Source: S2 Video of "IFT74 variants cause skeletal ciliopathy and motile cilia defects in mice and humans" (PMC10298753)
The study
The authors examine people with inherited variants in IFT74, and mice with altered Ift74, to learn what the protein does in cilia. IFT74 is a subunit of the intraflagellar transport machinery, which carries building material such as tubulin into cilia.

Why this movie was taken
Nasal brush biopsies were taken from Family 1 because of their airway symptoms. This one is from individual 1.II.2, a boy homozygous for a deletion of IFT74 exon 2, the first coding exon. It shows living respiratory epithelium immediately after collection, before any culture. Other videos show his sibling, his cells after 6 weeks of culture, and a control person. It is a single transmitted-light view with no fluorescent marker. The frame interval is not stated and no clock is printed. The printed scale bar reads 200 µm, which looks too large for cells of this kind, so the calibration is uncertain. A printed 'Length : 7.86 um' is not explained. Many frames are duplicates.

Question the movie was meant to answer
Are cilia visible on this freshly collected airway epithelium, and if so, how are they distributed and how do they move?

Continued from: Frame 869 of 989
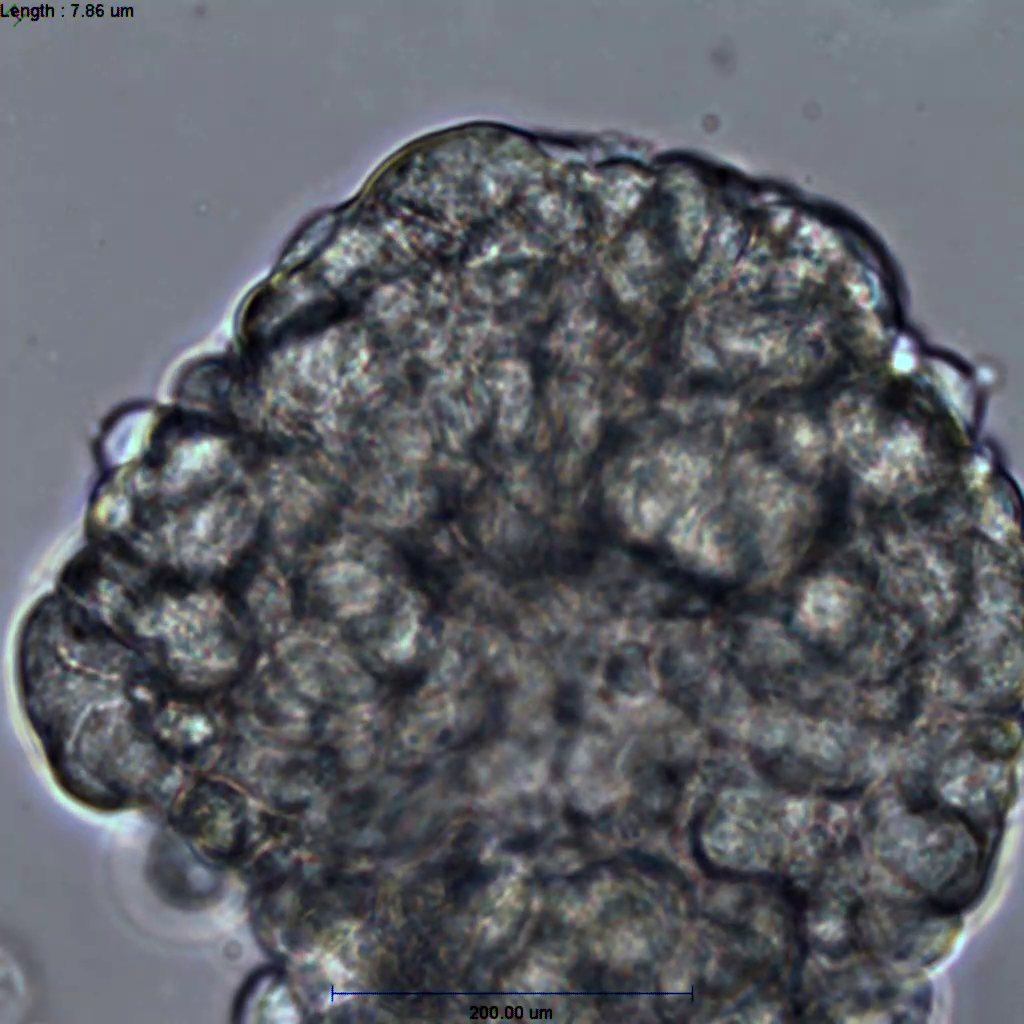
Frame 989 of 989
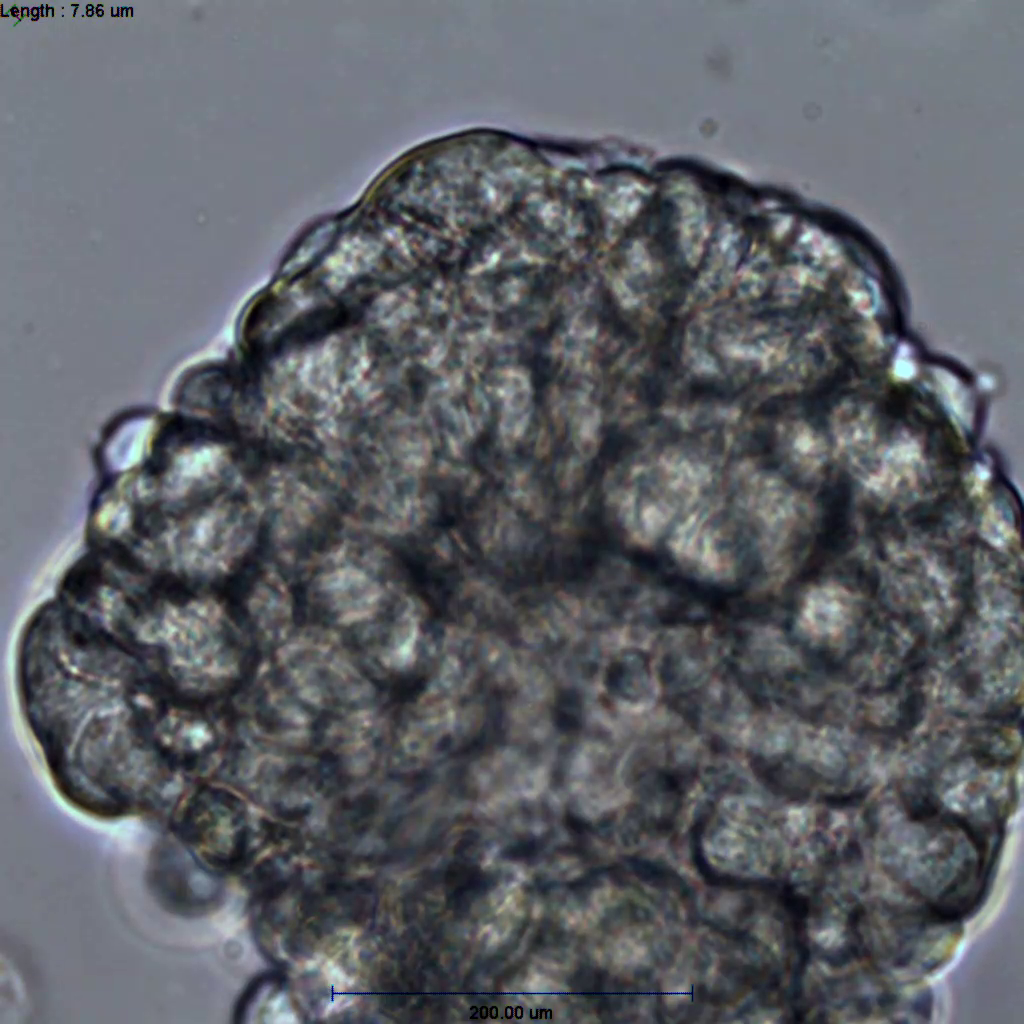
The epithelium ends the movie as it began, with no ciliary beating visible on its exposed cells. Along the flank, the rounded cells and blebs keep their contours and contacts, and the lines within the large lobe still do not bend. The clump shifts slightly without turning. The nearest particle and a more distant, blurred spot move broadly the same way, so shared drift explains most of this displacement without ciliary thrust.

Over the whole movie, no convincing ciliary fringe appears, so there is no distribution or beat pattern to describe. Vigorous, coordinated beating on these faces is unlikely. Poor tubulin delivery after loss of the IFT74 N-terminus could leave cilia few or short, but bare edges could also come from non-ciliated cells, hidden apical faces or damage. Staining for axonemes and basal bodies would separate these: docked basal bodies without normal axonemes would point to failed cilium assembly in cells that had become multiciliated.

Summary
In healthy airway epithelium, multiciliated cells sweep mucus with dynein-driven cilia, which intraflagellar transport builds by bringing tubulin to their tips. IFT74 works in this machinery, and losing its first coding exon could impair tubulin delivery. This movie tests the outcome, not that molecular step.

At frame 1, the brushed cells form a compact clump with rounded outer cells, blebs and mostly smooth, bare edges. Through frames 249, 497 and 745 these cells keep their contacts and contours, with no visible ciliary fringe, bending cilia or sustained surface current. The clump drifts by a similar small amount in each interval, less than about one outer cell's width in all, without measurable turning or deformation. A separate cell away from the clump moves almost equally, so this is drift of the sample. The nearest free particle wanders irregularly, as in Brownian motion, and lags slightly behind the clump in the second half, but is never swept along its edge. By frame 989 nothing suggests ciliary propulsion or progressive breakdown of the clump. Elapsed time is unknown, so neither a beat frequency nor a drift speed can be given.

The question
The movie answers the question partly. I see no convincing cilia on the sharply focused outer surfaces, so there is no distribution or beat pattern to describe. Frames 1, 249, 497, 745 and 989 show the same bare edges. Through the whole movie the medium just outside the cells fluctuates little more than medium far away. In the control person's fresh sample, tufts of cilia are plainly visible on several cells, and the signal there fluctuates about 8 to 16 times more than in the surrounding medium. The control was filmed with different settings, so this compares presence, not beat rate. Beating cilia of normal length on these exposed faces are therefore unlikely. The sibling's fresh clump and this boy's 6-week culture show no such flickering fringe either, which makes brushing damage alone a weaker explanation.

The movie does not show that cilia are absent. Very short, sparse or immotile cilia could be unresolved, and ciliated apical faces could lie inside the clump. In other siblings with a homozygous IFT74 exon 2 deletion, nasal cells carried few, short cilia with disordered microtubules on normal-looking basal bodies (PMC10586200), so unresolved stubs are a real possibility here. Bare outer cells could also be non-ciliated or damaged.

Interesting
1. The outer cells bulge and carry blebs that persist from frame 1 to 989; one bleb bears a slender stalk tipped by a bright bead, which stays still. This could reflect brushing injury, or rounded secretory or basal cells after epithelial remodelling. Confidence is high for persistence, low for cause. Viability dye with FOXJ1, MUC5AC and KRT5 staining, in patient and control brushings, would test it.

2. Thin curved lines in the large lobe stay fixed to the cell surface throughout. They are probably folds or cell borders; immotile cilia are less likely. Confidence is moderate. Acetylated tubulin, a junction marker and electron microscopy would decide.

3. A thin layer of material at the clump's top edge stays in place throughout. It could be retained mucus, which would fit poor clearance, or simply a flattened cell or membrane. Confidence is high that it stays, low for its identity. Mucin staining and bead tracking with high-speed imaging could identify it and measure any surface flow.

